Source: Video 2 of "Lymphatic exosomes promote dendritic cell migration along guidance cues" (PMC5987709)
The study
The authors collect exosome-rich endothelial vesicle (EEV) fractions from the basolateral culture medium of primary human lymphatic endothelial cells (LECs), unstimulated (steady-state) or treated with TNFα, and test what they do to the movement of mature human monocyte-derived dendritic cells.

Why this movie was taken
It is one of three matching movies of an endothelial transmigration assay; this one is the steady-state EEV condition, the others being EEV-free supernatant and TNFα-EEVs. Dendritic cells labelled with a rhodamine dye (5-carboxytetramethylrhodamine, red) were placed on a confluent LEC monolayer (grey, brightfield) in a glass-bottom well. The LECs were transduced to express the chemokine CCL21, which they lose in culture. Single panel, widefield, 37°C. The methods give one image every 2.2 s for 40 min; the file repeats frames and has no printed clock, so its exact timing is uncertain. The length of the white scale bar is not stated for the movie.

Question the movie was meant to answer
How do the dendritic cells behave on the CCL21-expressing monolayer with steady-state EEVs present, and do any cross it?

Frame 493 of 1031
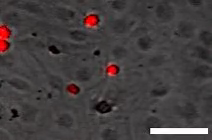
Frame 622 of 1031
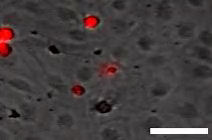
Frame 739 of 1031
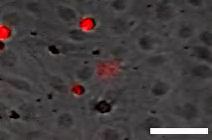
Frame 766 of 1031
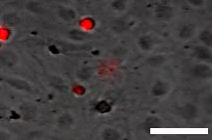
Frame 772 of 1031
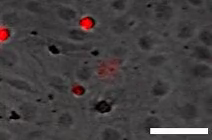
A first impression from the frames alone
Slow leakage into a flank patch, then near-complete transfer of the cell body in about a minute, with a small core left behind. Seen: a faint rhodamine patch forms on one flank (442-500). By 530-559 signal lies on two opposite flanks. Most of the bright body then empties by 589, and a small dense core stays in almost the same place until it fades (618-736). The time course has three phases: slow foothold, abrupt transfer, slow last part. Inference: this looks like a threshold process, in which a protrusion enters first, a pore dilates or the rear contracts, and the nucleus is the last bottleneck. The opposed flanks suggest the cell spreads outward from one fixed entry point rather than crawling through behind a single leading edge. Widefield cannot prove that the sheet lies beneath the LECs.

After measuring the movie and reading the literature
Immune cell crosses vessel lining in abrupt steps
One dendritic cell first pushed a faint extension to one side, then lost most of its rounded body within about a minute (the sharpest part within roughly 15-20 seconds), and finally drained a small leftover lump over several minutes, which is what a cell squeezing through the vessel-lining sheet is already known to look like.

The mechanism first: these movies have no depth, junction or nuclear label and no inhibitor, so nucleus, pore and contraction are untested, and the conservation test failed. What can be judged is shape and timing, in two fully visible crossings.

The dendritic cell nearest the centre of Video 2 stops crawling well before it changes shape. From about frame 461 a faint red lobe appears on its west side, clear of its own baseline and of the same measurement round a neighbour that never crosses. By 501-560 signal extends round the north towards the north-east. The lobes are widely separated but not opposite.

Then the body gives way. The bright area shrinks from 61 to 7 pixels between frames 543 and 585, about a minute or slightly more; the sharpest part, 559-569, lasts some 15-20 s. The ten-frame fall in peak red is about ten times the largest in the neighbour, and the phase ring weakens in the same interval. No encoder key frame coincides. A small core holds until about 630 and fades by 736, hardly moving. Two steps fit the body better than one, though the surrounding ring only slightly. The description is sound, with a later onset and less symmetry.

The likeliest biology is transmigration. The authors say crossed cells are spread and dimmer, and Fig. 4d marks what appears to be this cell as crossed. Leakage fits poorly because the sheet keeps its shape and later sends out an arm, but total signal does fall by 45%. Flattening on top is not excluded.

In Video 3 one fully visible cell also goes from bright sphere to dim sheet within about 20 frames, most of it in eight, without a comparable long core. So the fast step is 2 of 2, the three phases 1 of 2. A partly hidden event looks gradual, and an overlapped one was not measured. The Video 3 cell also made a side patch, dimmed, then re-brightened, crossing about 40 frames later. That would suit a reversible foothold, but image sharpness rises at the same time and debris drifts by, so it is a lead only.

None of this is new in kind. T-cell crossing is scored by loss of the phase ring and stepwise darkening, with protrusions first and the nucleus as a myosin-dependent bottleneck. Neutrophil crossing takes about two minutes in three phases. Dendritic cells on CCL21-expressing LECs pause about 450 s first. The source paper counts crossings; I found no kinetics in it. What remains is finer timing in two dendritic cells.

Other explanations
1. Lysis or dye leakage (~5%). For: total red falls ~45%. Against: the patch stays shaped for 300 frames and grows an arm; across the step the total changes little (17,019 at 557, 14,881 at 571, 16,464 at 599); the Video 3 counterpart stays motile. Clipping, display floor, bleaching and widefield geometry could explain the loss, but their shares were not measured.
2. Flattening on top of the LECs without crossing (~10%). For: no depth information; the core could be the nuclear bulge of a spreading cell. Against: loss of the phase ring and the authors' own classification.
3. Display or focus artefact making a gradual change look abrupt (<5% for the Video 2 step). Clipping hides slow thinning before the step (disk 118 to 100, frames 441-541), but cannot create the unsaturated drop followed by a second plateau, and the top cell does not change.
4. Within crossing: pore dilation, dendritic-cell contraction or nuclear deformation cannot be separated here.

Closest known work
Nearest: PMC3777879 (opened passages), T cells crossing endothelium under flow. Same: crossing scored by loss of the phase ring and stepwise darkening; protrusions pass under first; myosin IIA then squeezes the nucleus through; knockout cells often have multiple protrusions. Differs: mouse T cells, brain endothelial cells, shear, 15 s interval.
PMC4737874 (opened passages): neutrophil diapedesis averages ~2 min with early, mid and late phases; labelled pores, other cell type.
PMC11294460 (opened passages): dendritic cells on CCL21-expressing human LECs, mean 450 s arrest before crossing; 90 s interval, no fast-step kinetics in the passages read.
PMC6581778 (opened passages): lymphocytes extend a lamellipod, pass in an hourglass shape and re-expand.
PMC3828594 (opened passages): dendritic cells and lymphatic endothelium; no stepwise kinetics found.
Vaahtomeri 2017, the assay's source, was not found in the open collection: an unread gap.
Left as new: only finer timing of the step in 2 dendritic cells on LECs, and 1 possible reversal.

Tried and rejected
Encoder or splice jump at the step: rejected, key-frame jumps lie elsewhere. Signal conservation: fails, not interpretable because of clipping and display scaling. Truly opposite flanks: rejected, W/NW and NE. Onset at 442: not established, clear only from ~461. General three-phase course: not upheld, 1 of 2 fully visible crossings. The two-step fit was not run on Video 3, where only the 80-20% time was measured. Video 1: no crossing to compare. A late Video 3 cell that dims and shrinks without a clear sheet is unclassified. Videos 4-8 are other assays and were not opened.

